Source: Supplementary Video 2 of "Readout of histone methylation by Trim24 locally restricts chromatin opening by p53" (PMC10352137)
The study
The authors work in mouse embryonic stem cells and ask how Trim24, a cofactor that binds both p53 and histones, relates to what p53 does on chromatin, to its target genes and to the cells' response to stress. Trim24 carries a degron tag, so adding the compound dTAG13 rapidly removes the protein.

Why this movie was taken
It follows living Trim24-degron cells under stress. All cells express cytoplasmic GFP (green), which marks the cell body and does not report p53 or Trim24. Left panel (Act): doxorubicin, a DNA-damaging drug, to activate p53. Right panel (Act_Deg): doxorubicin plus dTAG13, to activate p53 and remove Trim24. Spinning-disk microscope, 20x objective. In their analysis, the authors count flat, attached cells as live and round, bright, detached cells as dead. The printed clock runs from 10 to 1440 min over 144 frames, about 10 min apart (the methods say 12 min). Scale bar 50 µm.

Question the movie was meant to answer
How do the cells behave over time after p53 is activated, and does removing Trim24 make any difference?

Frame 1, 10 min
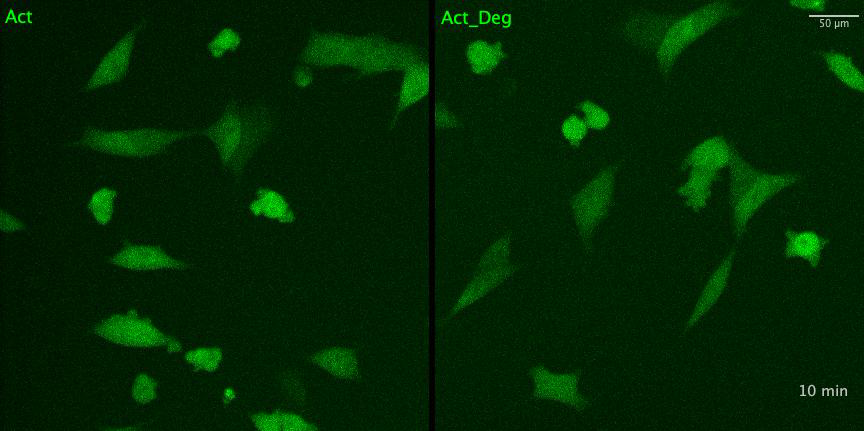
These mouse embryonic stem cells are mostly still alive and attached in both conditions, probably too early for a new p53 program to have changed their shape. In each panel, many cells lie spread and spindle-shaped or polygonal, with tapered processes, and one in Act reaches a neighbour through a thin extension; such shapes need working adhesions and an organised cytoskeleton.

From other work, doxorubicin traps topoisomerase II on DNA and causes double-strand breaks. Damage kinases then free p53 from Mdm2-driven destruction, and p53 switches on genes for arrest, repair or apoptosis. Stem cells are readily tipped toward death. Trim24 binds both p53 and histones, so it could tune which chromatin sites p53 uses; dTAG13 sends tagged Trim24 to the proteasome. The test is whether cells without it survive the same damage differently.

Both panels already contain compact, lobed cells, including a touching pair in Act_Deg. Their GFP looks brighter mainly because a rounded cell is thicker, not because expression has risen. They may be loosely attached, dividing or already stressed, and one frame cannot separate these. They set a baseline: only later rounding and detachment of the spread cells can be read as a response to treatment.

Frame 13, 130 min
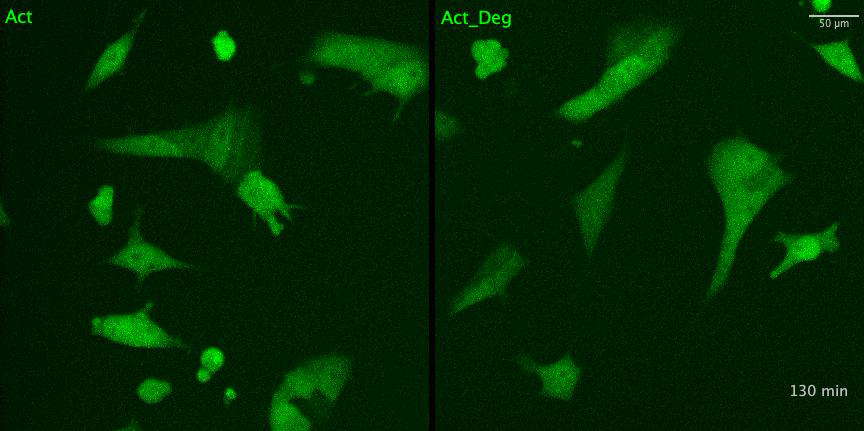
Two hours into doxorubicin, the cells in both conditions are still crawling, spreading and joining up. No clearly spread cell in view has rounded up and detached, so neither p53 activation nor Trim24 loss has a visible effect on survival yet.

In Act_Deg, the touching compact pair flattens together by 30 min, elongates, and reaches a spread neighbour by about 90 min. These were probably daughters re-spreading after division, so compact shape alone did not mean dying. Nearby, a lobed cell retracts its ragged arm and settles against its neighbours, forming one continuous group. In Act, a blebbing cell finally elongates against a spread pair, and two lower cells also join. Stem cells commonly cluster through E-cadherin, which may hold these contacts, though GFP cannot show it.

Some compact cells in both panels never spread. One in Act keeps remodelling into rounded lobes, perhaps early death, but it was already compact at the start. Damage signalling may be under way without yet disrupting adhesion or motility.

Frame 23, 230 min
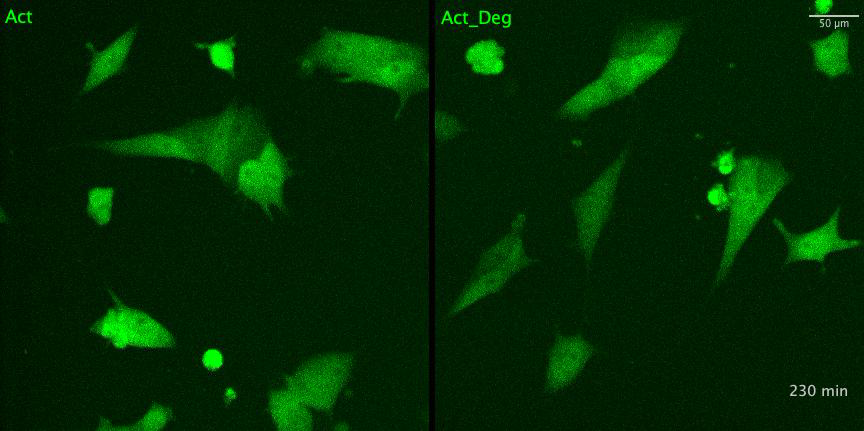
The first spread cells are now collapsing, one in each condition, so the baseline of intact attachment is breaking. In Act_Deg, the broad wedge is whole at 180 min, but by 200 min one side has become two blebbed clusters and debris, while the adjoining cell stays spread. This looks like apoptosis, in which caspases cut cytoskeletal proteins and actomyosin drives blebbing; it also shows that the wedge held more than one cell.

In Act, two spread cells link through a narrow bridge by 150 min and merge into one broad outline, with no border resolved. Between 210 and 230 min the upper part collapses into a bright, lobed mass on the lower, still-attached part. This is probably one partner starting to die, though abrupt retraction remains possible.

Timing allows a p53 target-gene response, but GFP cannot identify the cause. Most spread cells remain attached, and one collapse apiece shows no Trim24 effect.

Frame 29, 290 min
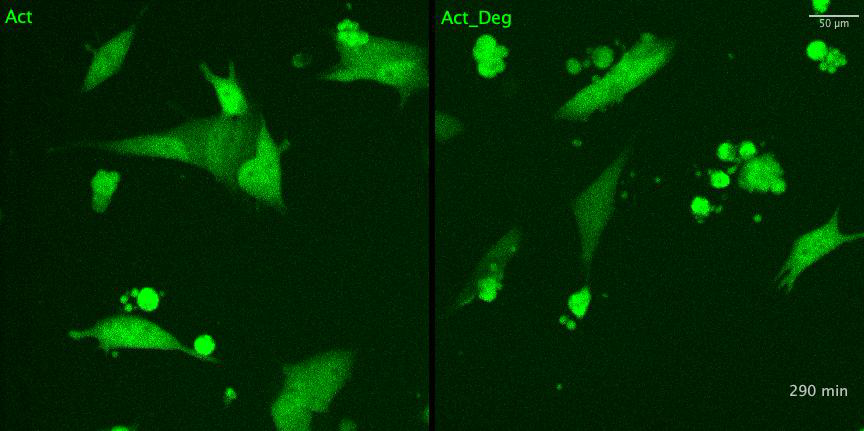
Death now spreads through the Act_Deg cells, while Act loses fewer. Without Trim24, the remaining wedge retracts its tail between 240 and 250 min and blebs down to a lobed remnant. The polygonal cell near the top edge becomes a cluster of blebs by 260 min, and the small lower cell does so by 270 min. One side of the broad upper group also breaks into rounded bodies, and a bright clump appears on the left spindle at 290 min, probably another cell collapsing. Going from spread to blebbed within 10–20 min fits caspase activation, which is switch-like once the threshold is crossed.

In Act, the lobed mass seen at 230 min becomes a round body with fragments while its partner elongates, supporting death of one partner. Part of the upper-right group collapses by 280 min, yet a compact cell re-spreads and joins the large triangular group.

Trim24 loss may lower the threshold for p53-driven death, perhaps by altering p53 stability or target choice. Few cells in one field make this only suggestive.

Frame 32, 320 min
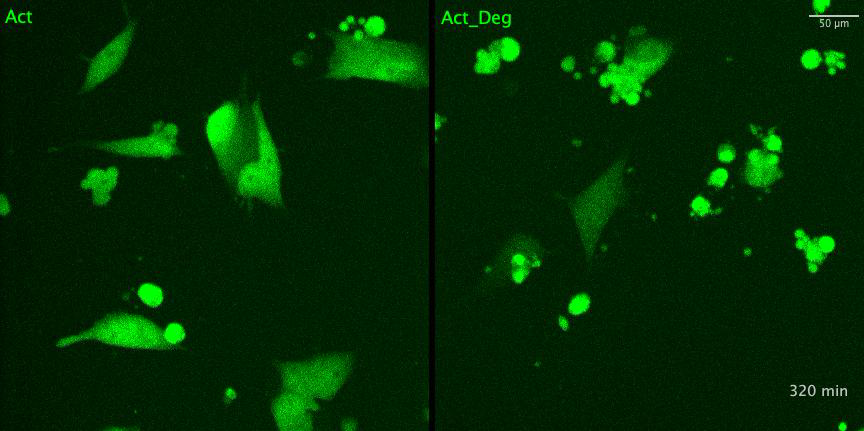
Death keeps outpacing survival among the Act_Deg cells. The branched cell at the right is still spread at 300 min but is a cluster of blebs by 310. The cell entering from the left edge shrinks to small bright bodies by 300 min. One end of the long upper group contracts into ragged projections at 310 min, then blebs by 320 while the other end stays smooth, so neighbours sharing the same drug commit at different times. Such asynchrony suggests each cell crosses its own apoptotic threshold. The central spindle remains attached and broadens, so Trim24 loss does not kill every cell at once. The faint left cell withdraws its ends around bright bodies; it may be dying, or living beneath another cell's remains.

In Act, the large triangular group splits between 310 and 320 min, when a broad, faint member spanning its middle disappears and a small cluster of blebs takes its place, so this member probably died. The blebs lie against the tip of the left member, which stays smooth and elongated. The compact cell that had joined the top of the group slides down and flattens into a crescent along the newly opened edge, so its adhesion and spreading still work. Most other spread Act cells persist, strengthening the contrast, though the sample remains small.

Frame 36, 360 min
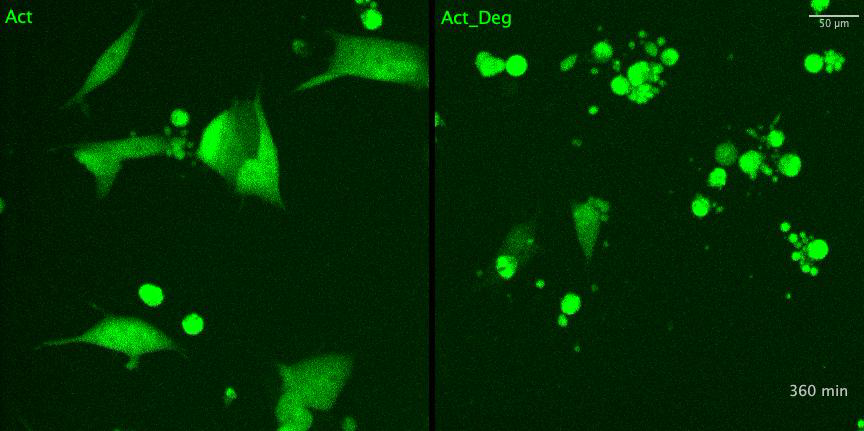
Without Trim24, nearly every cell in view has now committed to death, while several Act cells re-spread under the same drug. In Act_Deg, the smooth end of the upper group contracts and fragments by 360 min, and the remnant at the right rounds up. The central spindle is intact at 350 min but has lost its long arm and blebs there by 360. The fragments still hold GFP, so their membranes remain sealed, favouring apoptosis over lysis. The faint left cell stays flat as the bright bodies shift to one end, probably another cell's remains.

In Act, the lobed cell elongates and flattens from 340 min, then joins the left spindle, so its lobing was reversible. The blebs beside that spindle drift off as separate bodies and the spindle stays smooth, supporting the death of a single neighbour. The crescent-shaped cell of the triangular group spreads further and points toward the spindle. Adhesion and protrusion thus still work in Act, consistent with Trim24 restraining p53-driven killing, though GFP cannot show p53's role.

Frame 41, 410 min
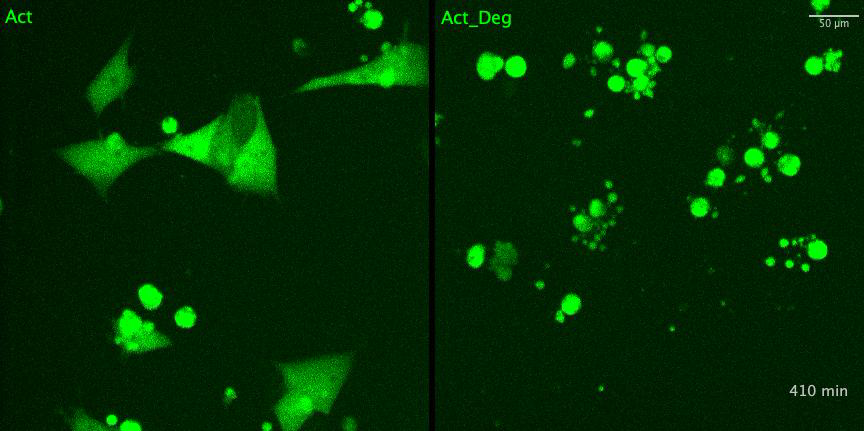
The last attached cell without Trim24 now dies, and doxorubicin alone also starts killing further Act cells. In Act_Deg, the blebbing central spindle breaks into small bodies by 370 min. The faint left cell is still flat, with a protrusion, at 390 min as the bright bodies slide off it, supporting my view that they belonged to another cell. It then contracts by 400 min and is lobed by 410, so no clearly spread cell remains in view.

In Act, the lower spindle withdraws its long tail by 380 min, is smooth and compact at 390, and blebs from 400, although one edge stays flat. Part of the upper-right group also gives way to rounded bodies around 390 min, probably one member dying beside a survivor. Meanwhile, the left cell touches the triangular group, loses contact and reaches it again, so its motility persists.

Because death looks alike in both conditions, Trim24 loss probably changes when or how readily cells commit, rather than how they die.

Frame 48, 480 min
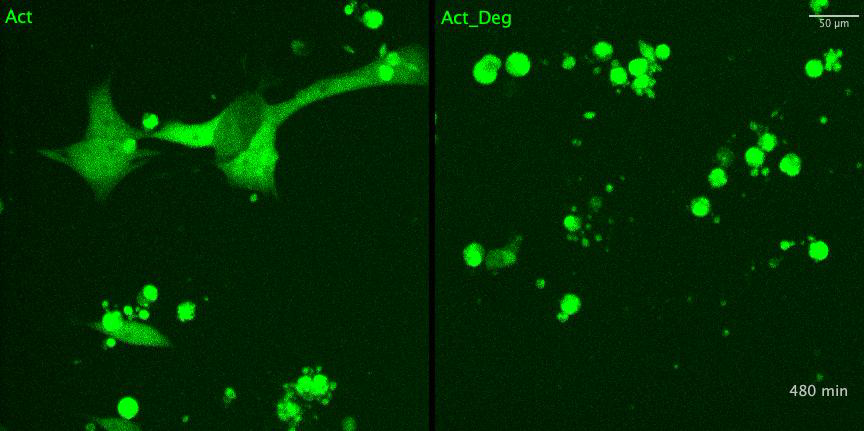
Cells with Trim24 now split between survival and death under the same drug. In Act, the upper-left spindle extends onto the left cell by 430 min, and the upper-right group grows a process that reaches the triangular group by 450 min and thickens into a bridge. Their adhesion and protrusion machinery still works after eight hours of doxorubicin, and clustering may help them stay attached. Yet the broad lower-right group starts blebbing on one side at 420 min, contracts raggedly by 430, and is rounded bodies by 460, so Trim24 does not prevent death.

The flat edge of the lower spindle lengthens into a smooth spindle beside the blebs, so it was probably a separate survivor.

In Act_Deg, the central bodies dim and dwindle, perhaps as membranes begin to leak, though drifting out of focus is possible. The faint left cell continues its collapse: it divides into lobes, and one stretches into a short, beaded arm from 430 min while the rest condenses into a small oblong body. Dying cells of other types shed apoptotic bodies from such beaded strings (PMC4490561). The arm therefore looks like disassembly rather than renewed spreading, and this cell has probably died.

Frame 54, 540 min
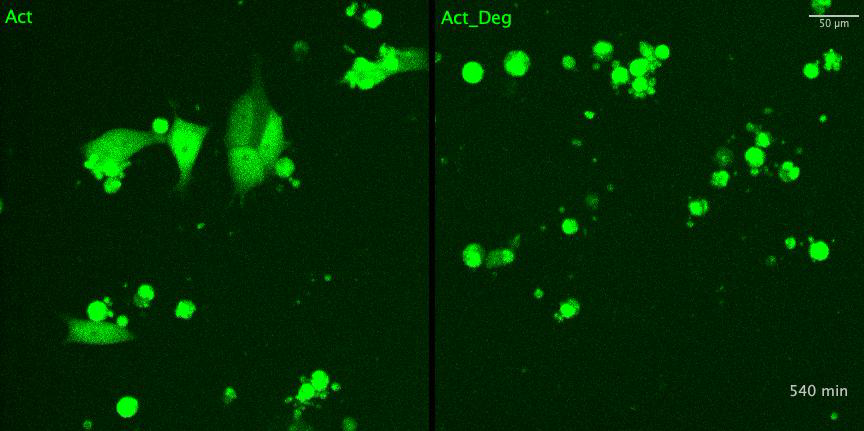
Doxorubicin is now killing cells even inside the connected Act cluster, so Trim24 and neighbour contact do not guarantee survival. The bridge to the triangular group holds until 530 min, but by 540 it has snapped: the upper-right side has become a blebbed mass, while the triangular group keeps its smooth, spread cells. The partner pulling away was probably dying, its contractile cortex retracting as adhesions failed. The left group is still star-shaped at 520, withdraws its arms by 530 and blebs along one side by 540, while the rest stays smooth; it may be one of two overlapping cells dying. These losses weaken my suggestion that clustering helps protect cells.

Survivors still remodel their adhesions. The brighter middle cell leaves the triangular group by about 510 min and re-spreads beside the left group, and the lower spindle broadens and shifts.

In Act_Deg, no cell re-spreads, and the left cell that broke into lobes stays a small, immobile body. With no clearly living cell left there, the contrast now rests on Act's later, incomplete losses.

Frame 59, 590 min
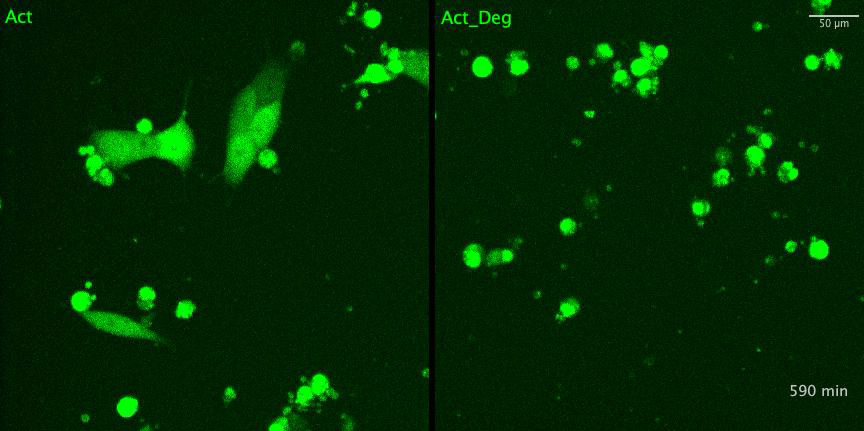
The doxorubicin-treated cells that still have Trim24 pause in their losses, and the attached survivors keep reshaping. In the left Act group, the blebs condense into discrete round bodies at the margin while the smooth cell stays broad, supporting my guess that one of two overlapping cells died. Its brighter neighbour narrows into a spindle by 570 min, then widens and presses broadly against it by 590, probably rebuilding adhesion through actin-driven protrusion. The triangular group elongates together without losing a cell, and the lower spindle stretches and shifts past the remains beside it. The upper-right dying mass sheds fragments beside a still-spread cell, so death of one member does not quickly spread to its neighbour.

In Act_Deg, no cell re-spreads. One large rounded body keeps its GFP until 580 min, then shrinks, turns lobed and loses about a quarter of the signal by 590, with no new fragments beside it. Its membrane probably gave way, as in secondary necrosis of an already detached cell. The survivors in Act may have repairable damage or sub-threshold p53 activity, but GFP cannot distinguish these.

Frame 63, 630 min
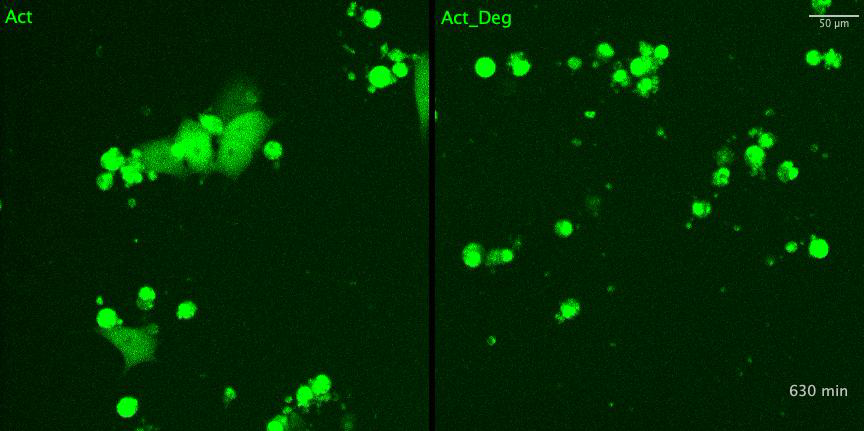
Cells that still have Trim24 resume dying under doxorubicin after the brief pause, while their neighbours keep migrating and regrouping. The left Act group is smooth until 610 min, but by 620 a new lobed, blebbing mass marks its outer edge, beside the older remains. The rest stays flat, so another overlapping cell has probably died, and the group held more cells than its outline showed. A rounded body also appears beside the triangular group at 620, perhaps one of its members collapsing, as the faint upper cell draws in its long tip.

The survivors still crawl: the brighter cell of the left group advances to meet the triangular group by 630 min, and the lower spindle shortens into a polygon, with a round body travelling alongside, probably stuck to it. At the upper right, the dying mass rounds up while its spread neighbour pulls away and elongates, so that neighbour outlives it.

In Act_Deg, nothing re-spreads, consistent with irreversible death there.

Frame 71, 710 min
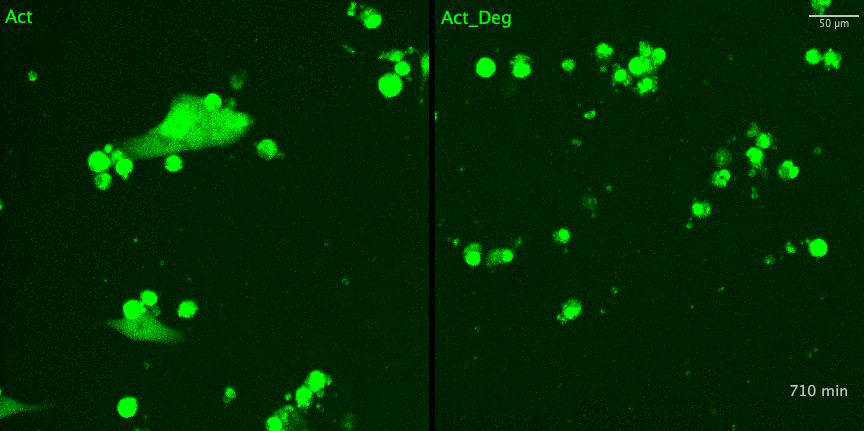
Survivors that still have Trim24 remain motile nearly twelve hours into doxorubicin, and no attached cell clearly blebs apart in this interval. In Act, the gap between the left and triangular groups closes by 640 min and they become one broad cluster. Its left cell pulls away from the dead bodies by 660, spreads sideways until 680, then extends a tapered front that reaches them again by 710. Such reversible retraction needs working actin and adhesion turnover, unlike the one-way collapse of dying cells. The faint upper cell is still spread at 670 but not separately visible from 680; it probably slid under its neighbours, though its death is possible. A round body appears under the cluster by 700, either shed remains or a new casualty.

The lower spindle narrows and stretches while a round body shifts along it. The upper-right survivor largely leaves view, so its fate is unknown, and another cell's process enters at the lower left.

In Act_Deg, nothing re-spreads.

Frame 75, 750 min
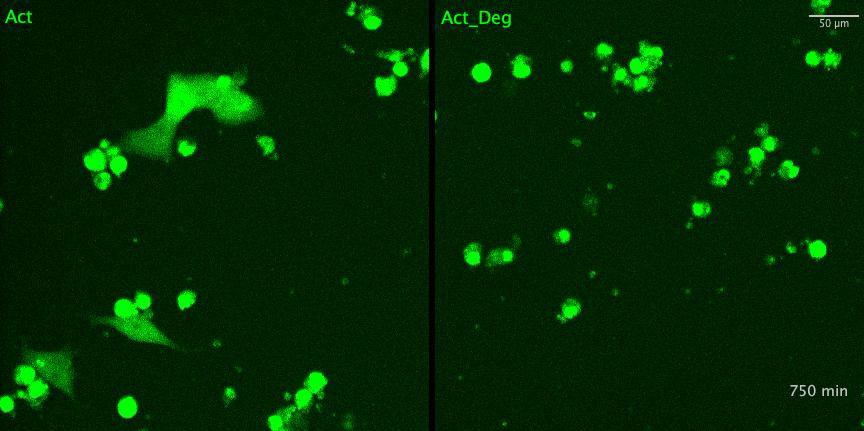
Survivors that still have Trim24 keep crawling and spreading after more than twelve hours of doxorubicin, and none of the attached cells clearly collapses. In Act, the left cell of the broad cluster changes from a tapered arm into a wide fan by 750 min, probably through actin-driven protrusion at its free end. The rest of the cluster shifts away, so the cells between narrow into a smooth neck but stay joined, and the contacts bear the stretch. The round body beneath the cluster is left outside it and becomes notched, so it is already a detached remnant.

The cell entering at the lower left arrives as a flat polygon with rounded bodies beside it. It may be towing them, or a neighbour may have died out of view. The lower spindle grows longer, thinner processes at both ends.

At the upper right, the large ball left by the cell that died earlier shrinks, turns lobed and loses GFP in one step between 720 and 730 min, without new fragments; its membrane probably ruptured roughly three hours after that cell collapsed. In Act_Deg, still nothing re-spreads, so the difference in survival persists.

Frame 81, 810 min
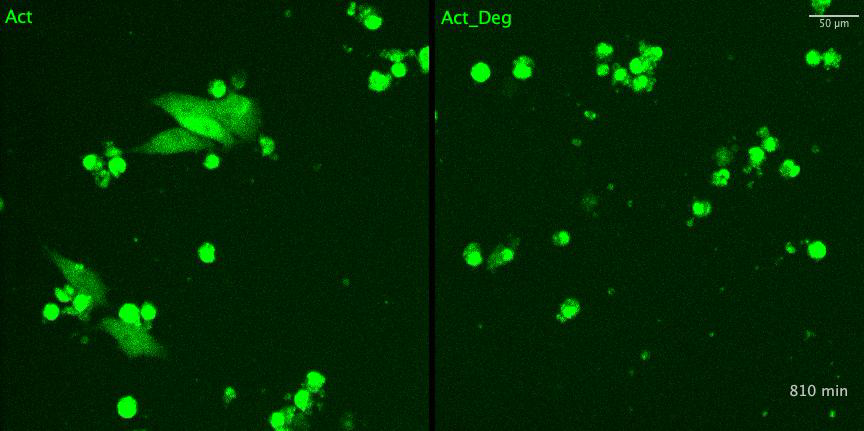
Most cells that still have Trim24 continue to migrate and reorganise their contacts after more than thirteen hours of doxorubicin, and none visibly blebs apart. In Act, the smooth neck shortens from 770 min as the brighter cell moves toward the fan-shaped cell. By 800, the cluster has become closely apposed, elongated cells, at least three with partly visible borders. Their cortical tension and adhesions probably drew the group together. At the cluster's far end, however, a rounded outline emerges from 800 min within the spread area, perhaps one member starting to round up.

The cell from the lower left migrates nearly 100 µm, turning and changing from polygon to spindle. Rounded bodies follow each turn while a nearby round cell stays put, so it is probably towing them through adhesion. The lower spindle withdraws its long processes by 780, then spreads again with its own passengers. Such polarity changes show that damage has not disabled these survivors' motility machinery.

In Act_Deg, the small left body only shifts its shape around its bright core and stays in place, as expected of a dead cell; no cell re-spreads.

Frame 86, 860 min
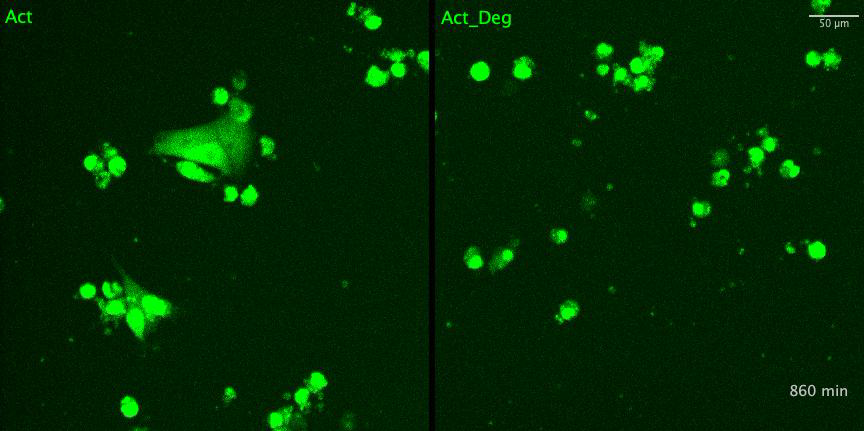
Cells that still have Trim24 pull in their spread edges and gather closer together, and one member of the upper cluster is probably lost. In Act, the rounded outline at the far end of that cluster becomes a dim, hollow ball by 840 min and sits at the cluster's margin by 860. This is probably a member that has rounded and died, though older remains carried there are possible.

The lower-left member withdraws its long arm by 820 min and becomes a compact, smooth oval, leaving a faint thread, probably a retraction fibre. It looks brighter because it is thicker. A gap opens along its neighbours, so the contact is loosening; early death, mitotic rounding or simple retraction are all possible, but 40 minutes without blebs argues against rapid apoptosis. The cell above it draws back its front by 840, then extends a new taper, so protrusion still works.

The two lower migrating cells meet by 820 along with their rounded passengers. One shortens into a thick, smooth spindle and the other narrows to a fine tip, so contractility now outweighs spreading.

A detached round body travels about 70 µm to join another while other remains stay put, perhaps pulled by an unseen process. In Act_Deg, nothing re-spreads.

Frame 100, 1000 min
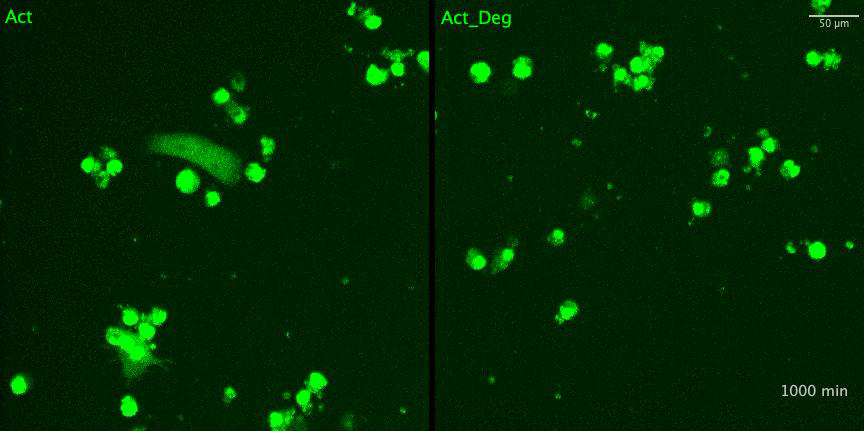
Cells with Trim24 now lose attachment after more than fourteen hours of doxorubicin, leaving the upper Act cluster as one flat arc, probably two joined cells. The dim, hollow ball parts from the cluster by 890 min. The compact oval cell rounds up smoothly by 930 min and does not re-spread, so its earlier withdrawal was probably the start of detachment. The brighter middle cell stays flattened until 930, then rounds by 950. Only one of these two round bodies remains by 970; the other probably floated off. Their smooth rounding suggests adhesion loss before blebbing. Neither visibly divides, so mitosis looks less likely, but their viability is uncertain.

The faint part behind them shows two lobes with a waist at 920–940 min, which suggests two cells. It contracts at one end, then elongates into a smooth arc by 1000 min, so its cells still remodel their cytoskeleton together.

In the lower group, the brighter cells round up while a fainter cell keeps spreading beneath them and regains a pointed, fan-like edge.

In Act_Deg, nothing re-spreads. Trim24 therefore seems linked to later death rather than lasting protection.

